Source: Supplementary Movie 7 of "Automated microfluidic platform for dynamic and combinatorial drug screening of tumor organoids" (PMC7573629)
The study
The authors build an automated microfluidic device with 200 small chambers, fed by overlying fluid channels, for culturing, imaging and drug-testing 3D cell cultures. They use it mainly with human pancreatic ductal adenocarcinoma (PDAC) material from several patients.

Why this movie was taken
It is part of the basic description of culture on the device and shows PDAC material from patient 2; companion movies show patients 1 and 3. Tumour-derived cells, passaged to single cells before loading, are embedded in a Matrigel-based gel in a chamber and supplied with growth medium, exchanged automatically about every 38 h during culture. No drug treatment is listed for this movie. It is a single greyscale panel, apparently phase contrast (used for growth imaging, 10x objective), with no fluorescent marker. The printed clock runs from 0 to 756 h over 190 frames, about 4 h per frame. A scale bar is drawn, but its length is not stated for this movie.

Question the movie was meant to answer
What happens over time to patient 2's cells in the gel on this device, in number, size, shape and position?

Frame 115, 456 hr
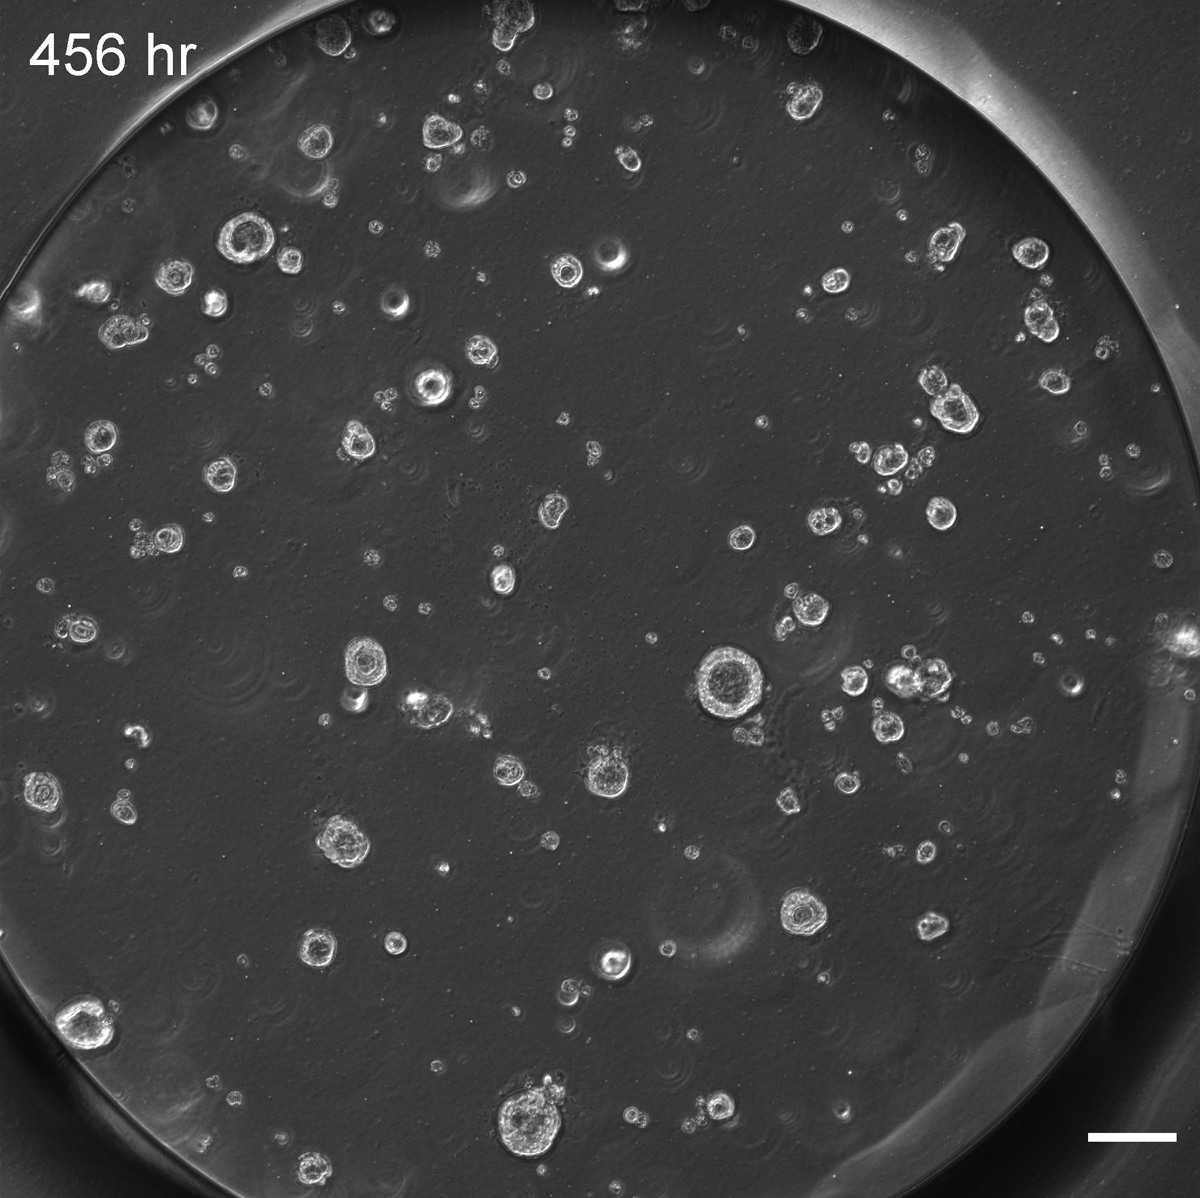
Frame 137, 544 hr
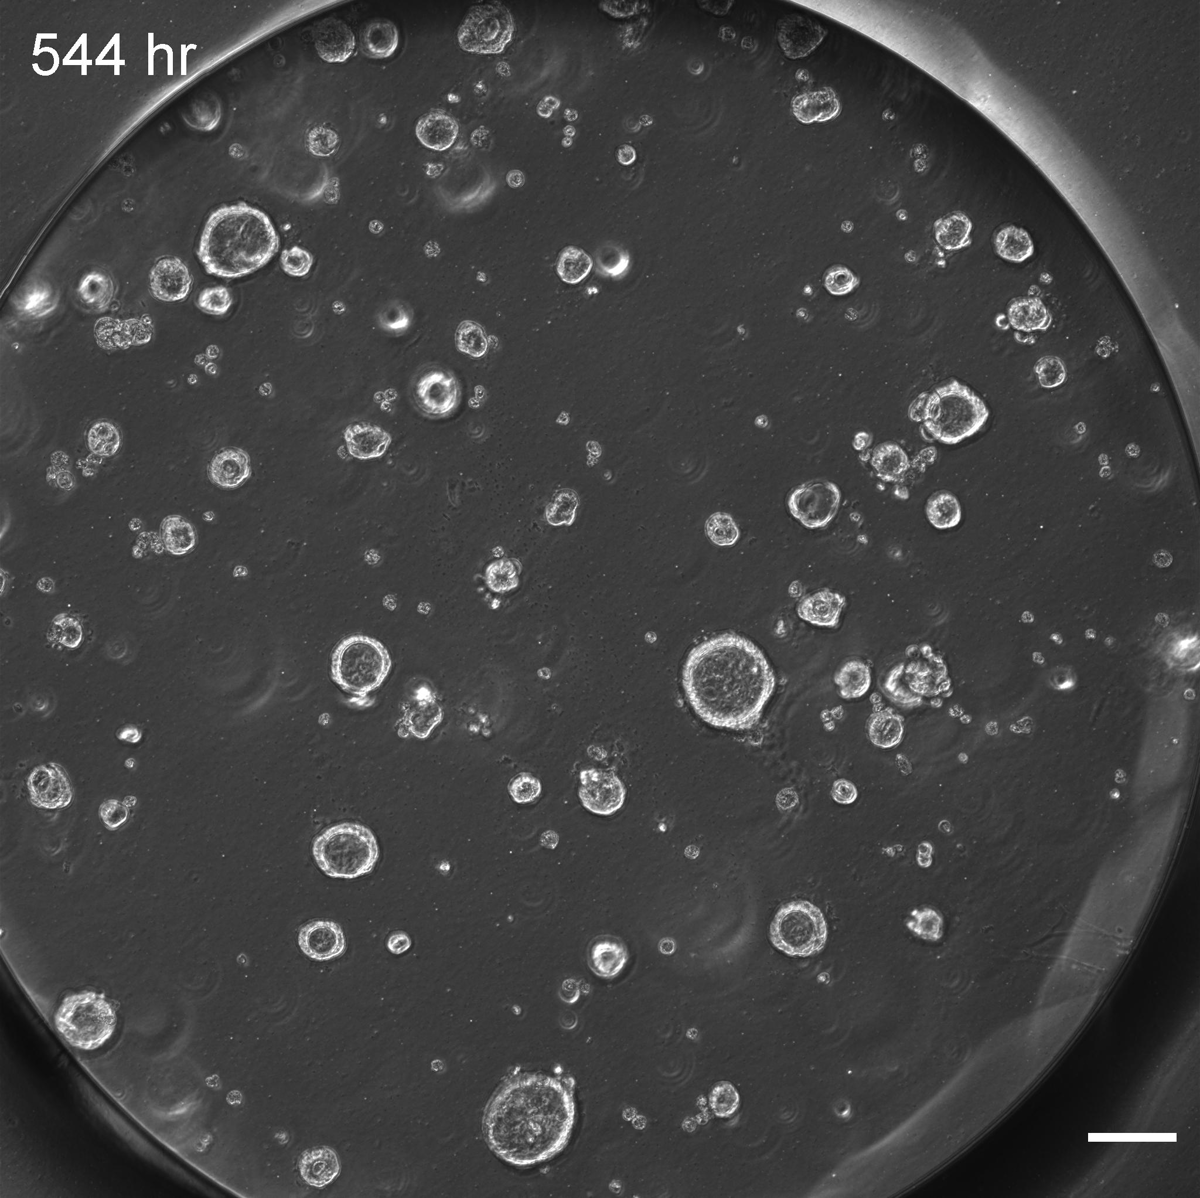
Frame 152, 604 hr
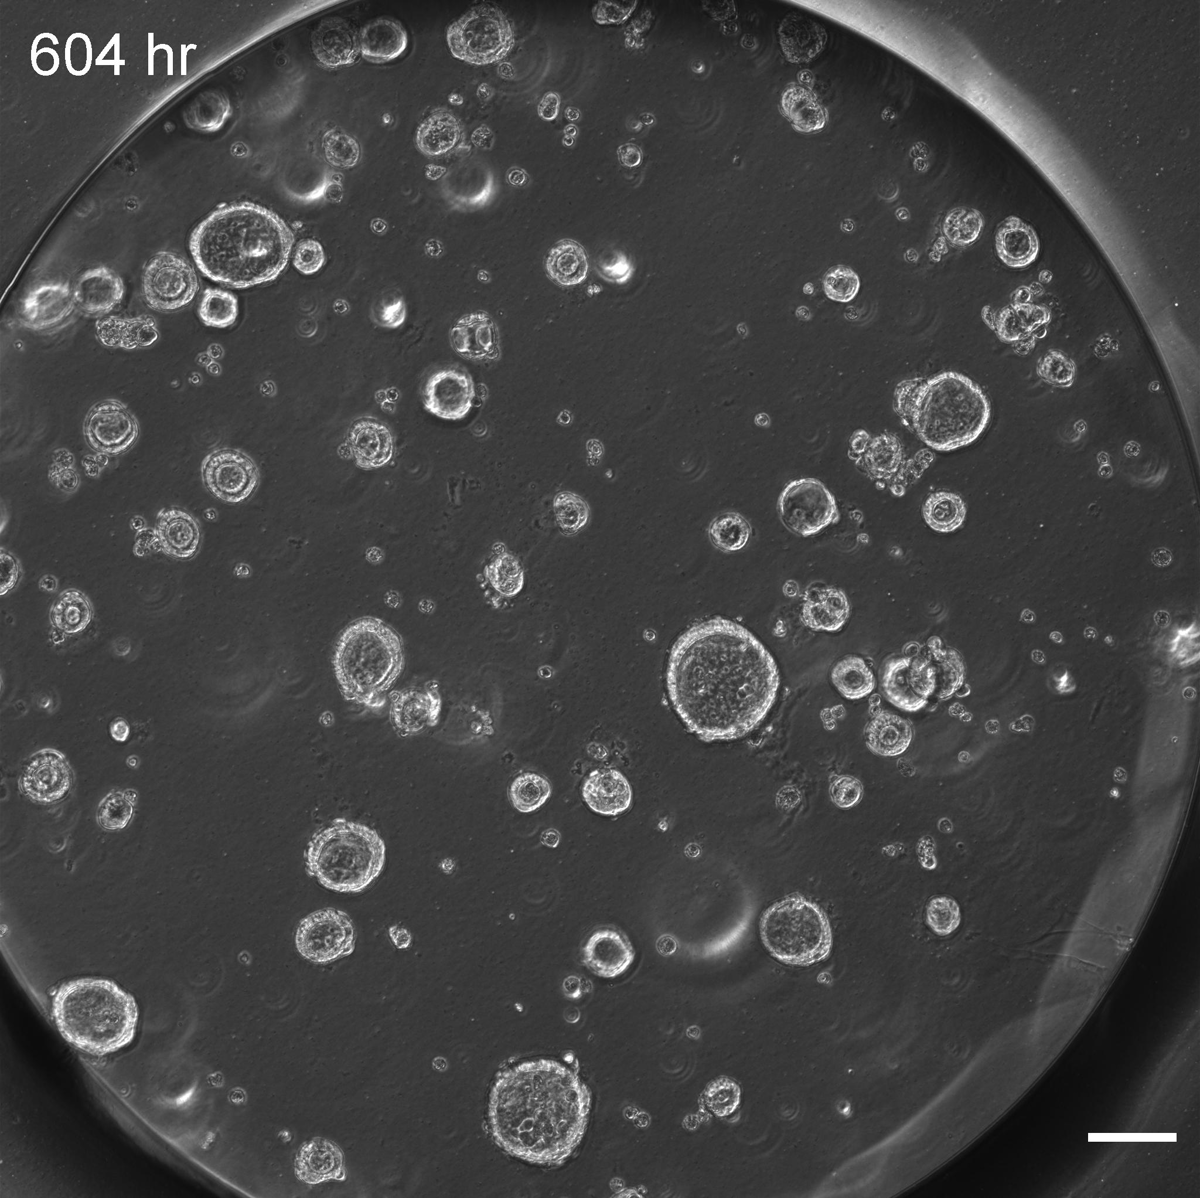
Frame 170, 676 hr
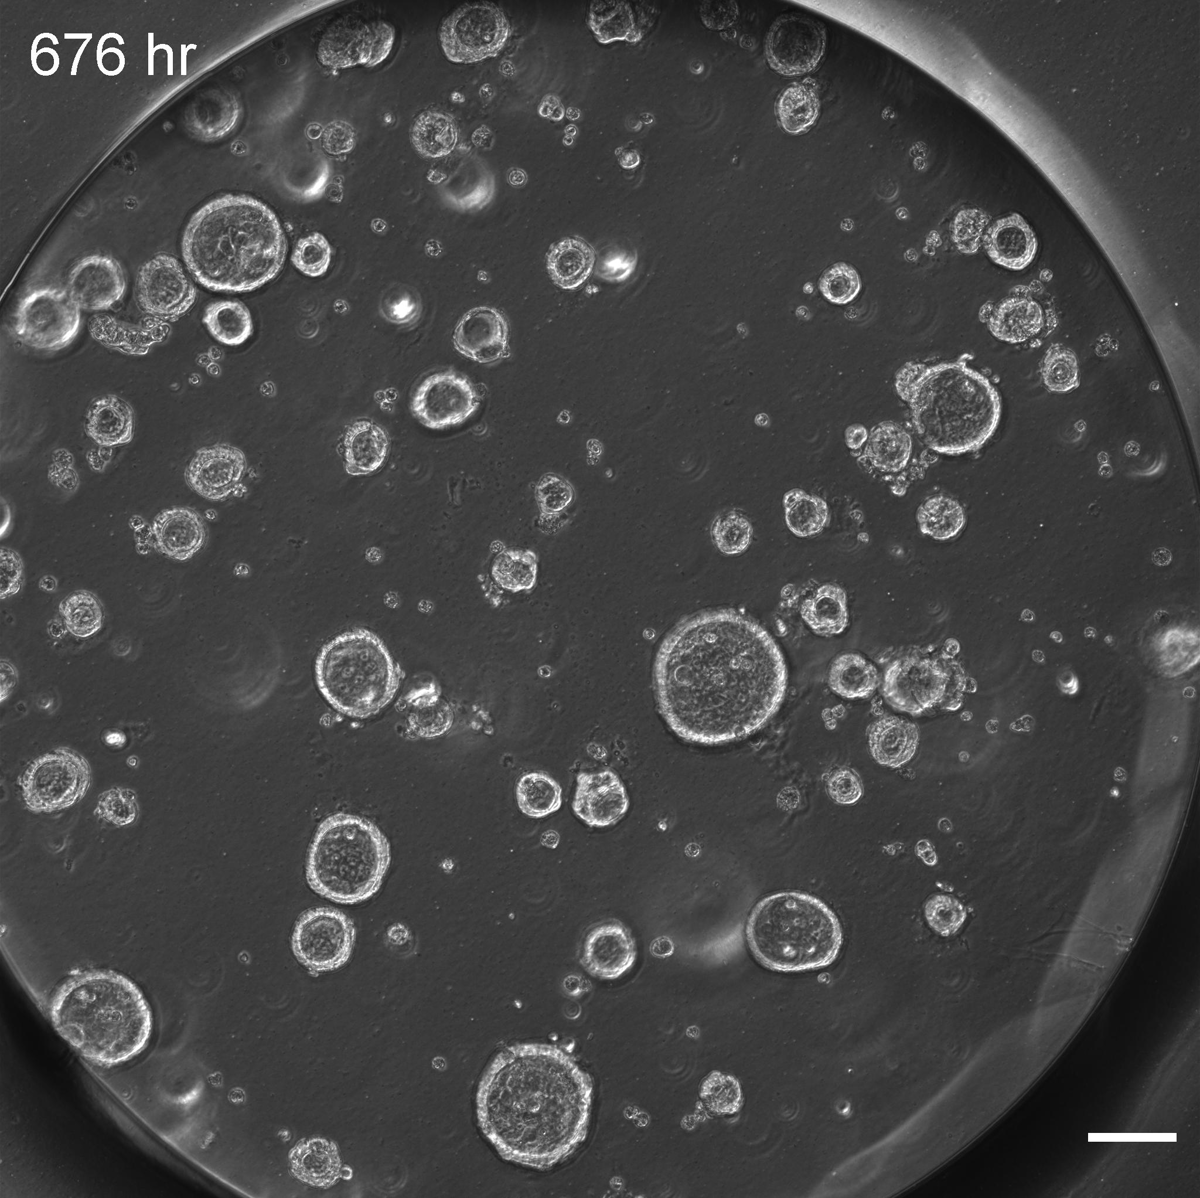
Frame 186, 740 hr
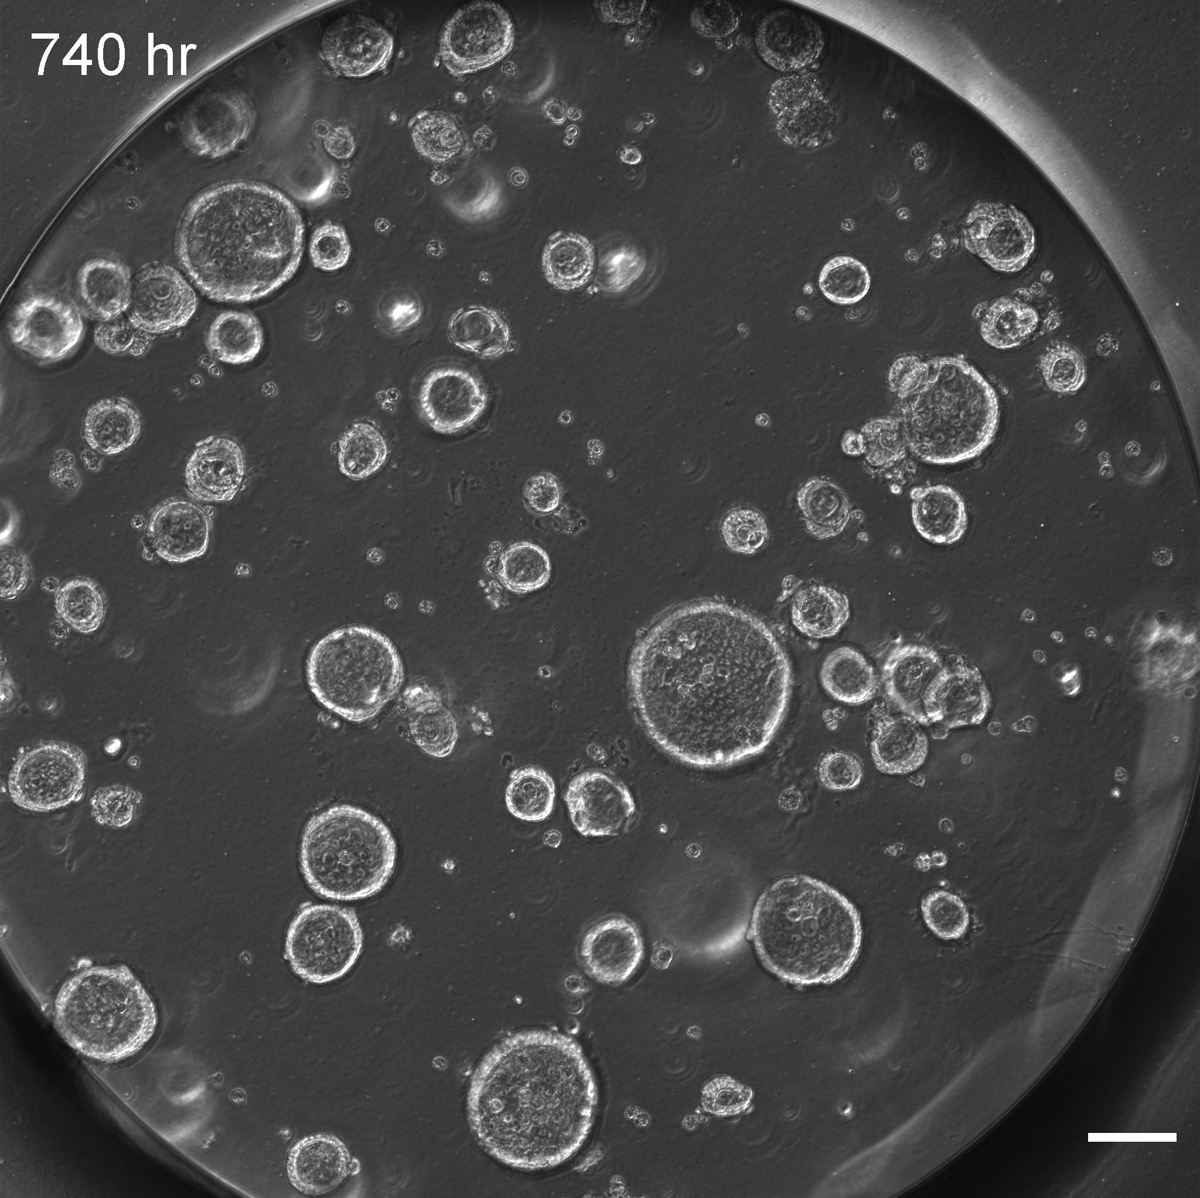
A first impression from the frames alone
A tiny few-cell unit briefly inflates, returns to a doublet and never grows. Seen: the unit looks like a doublet around 324-388 h, is round or oval around 408-472 h, and is a clear thin-rimmed vesicle at 496 h. It is a doublet again by 516 h and remains small to 756 h. Its site held an apparent single cell at the bubble edge at 0 h. Inference: perhaps only two or three cells can enclose and lose a fluid space, so lumen opening may need few cells while sustained growth needs something more, such as sealed junctions or proliferative capacity. One vacuolated or ballooning cell, or rotation, could look similar. The notes do not mention it.

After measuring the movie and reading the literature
A two-cell cancer cluster inflates once, then deflates
In a film of pancreatic cancer cells growing in gel, one tiny cluster slowly swelled into a clear bubble, lost about half its apparent volume within two frames and was a pair of bodies again; but a second, single-looking body in the same film also ballooned and shrank, so the bubble need not have been a cavity shared by two cells.

First, what is missing: no label shows membranes, nuclei, junctions or fluid, so whether two cells shared a sealed cavity cannot be tested here.

The small unit beside a granular speck at about x 926, y 852 is real. From 316 to 388 h on the printed clock it looks like two overlapping cells. It then becomes round and single-looking, turns foamy inside and slowly enlarges. By 492-496 h it is a clear, thin-rimmed vesicle about 34 um across, if the bar is 100 um as in Fig. 2a. One frame later two crescents face each other across a gap, and by 504 h they are a compact pair. Outline volume rises from about 5k to 12.2k px^3 and falls to 5.1-5.7k within two to three frames, with the interior darkest at the peak. A second estimate agrees. Fixed neighbours remain in place and sharp, so focus and drift are excluded.

Ordinary division fits poorly: the lineage's one apparent division, at 252-256 h, is bright and loses no volume. Loss of fluid fits better, but is inferred.

Two readings are nearly equal. A cavity between two cells (about 45%) is favoured by the facing crescents and by known two-cell lumen opening in pancreatic cells. Ballooning of one vacuolated cell (about 43%) is favoured by an isolated, single-looking body in the same field that turns foamy, balloons three- to fourfold, and deflates without ever being a pair. So of two clear in-focus cases, only one shows two bodies. The target also has a foamy stage, looks single at 400-412 h, and later one partner turns foamy alone.

'Never grows' is broadly right: no lasting cyst forms while a neighbour passes 2,000 px. But the body sheds debris, apparently divides and swells again. Its identity with the 0 h cell is hidden by a bubble.

Two companion movies gave no clear repeat, though most candidates were out of focus and one was not viewed; absence is not established.

The source text, Fig. 2 and supplement text searched do not describe the event; the image of Supplementary Fig. 4 was not viewed. Fig. 2a shows this same field, but its Day 7 panel resembles frames clocked at about day 28, so durations in hours are unsafe.

The nearest paper opened, PMC11269295, reports transient microlumens that grow then deflate in larger mouse PDAC organoids. What remains is one unlabelled, possible two-cell case. The idea that opening needs few cells but growth needs sealed junctions or proliferative capacity is not tested.

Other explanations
(a) One vacuolated, ballooning cell with its partner over or beside it: about 43%. FOR: the isolated body at x 370, y 555 turns foamy at 20 h, balloons from 4.6k (0 h) to about 15-17k px^3 with a thin rim at 80-92 h, deflates to about 5.6-6k by 140 h, never appears as a pair, later turns granular. AGAINST: two facing crescents at 500 h. (b) Mitotic rounding and division: about 5%. AGAINST: the same lineage's apparent division at 252->256 h stays bright (69 -> 74) with inscribed volume 3.3k -> 4.3k, whereas here contrast is lowest (39) and volume halves; this control is one event. (c) Rotation or sliding of two cells: about 4%. It could explain the rounding at 400 h and part of the apparent volume change if the body is flattened, but not the clear interior. (d) Focus, drift or display artefact: about 1%. (e) Other, e.g. osmotic response to medium exchange: about 2%; exchange times are not given, so not testable.

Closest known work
Nearest: PMC11269295 (opened by passages), murine PDAC organoids with fluid-driven lumens and 'transient microlumens that grow then deflate'. Same: transient fluid spaces in PDAC. Differs: within large branched organoids in a different culture. PMC12238380 (opened by passages): lumens nucleate between two MDCK or pancreatic cells after division or contact in about 2 h. Same: two-cell lumen opening. Differs: no return to a doublet without growth in the passages read. PMC8460836 (opened by passages): mentions irregular lumens in two-to-three-cell MDCK spheroids; concerns shape. PMC4822036 and PMC11609601: abstracts only, lumen polarity at first division or two-cell stage. Left as new, at most: one possible inflate-and-deflate episode of a human PDAC pair that forms no cyst.

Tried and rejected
Segmentation runs 11, 13 and 17 failed (frames are RGB). A check locked on to the debris after 292 h and was discarded; a check follows the right body (overlay checked). In a check the second-case readout returned None because x and y were swapped; a check replaces it, and the dips at frames 18 and 23 of that track are probably segmentation errors. Main-movie screen: target recovered at frame 125 as positive control; 7 of the other 9 hits viewed: two are the same out-of-focus unit, one bubble/edge blur, two clusters with dying or crowded cells, one equivocal cluster at x 951, y 935 near frame 33 (two stretched bodies, 5.6k -> 12.7k -> 6.1k, later single-looking), one real ballooning body. Two hits not viewed. Integrated brightness is not a mass measure in phase contrast and was not used.

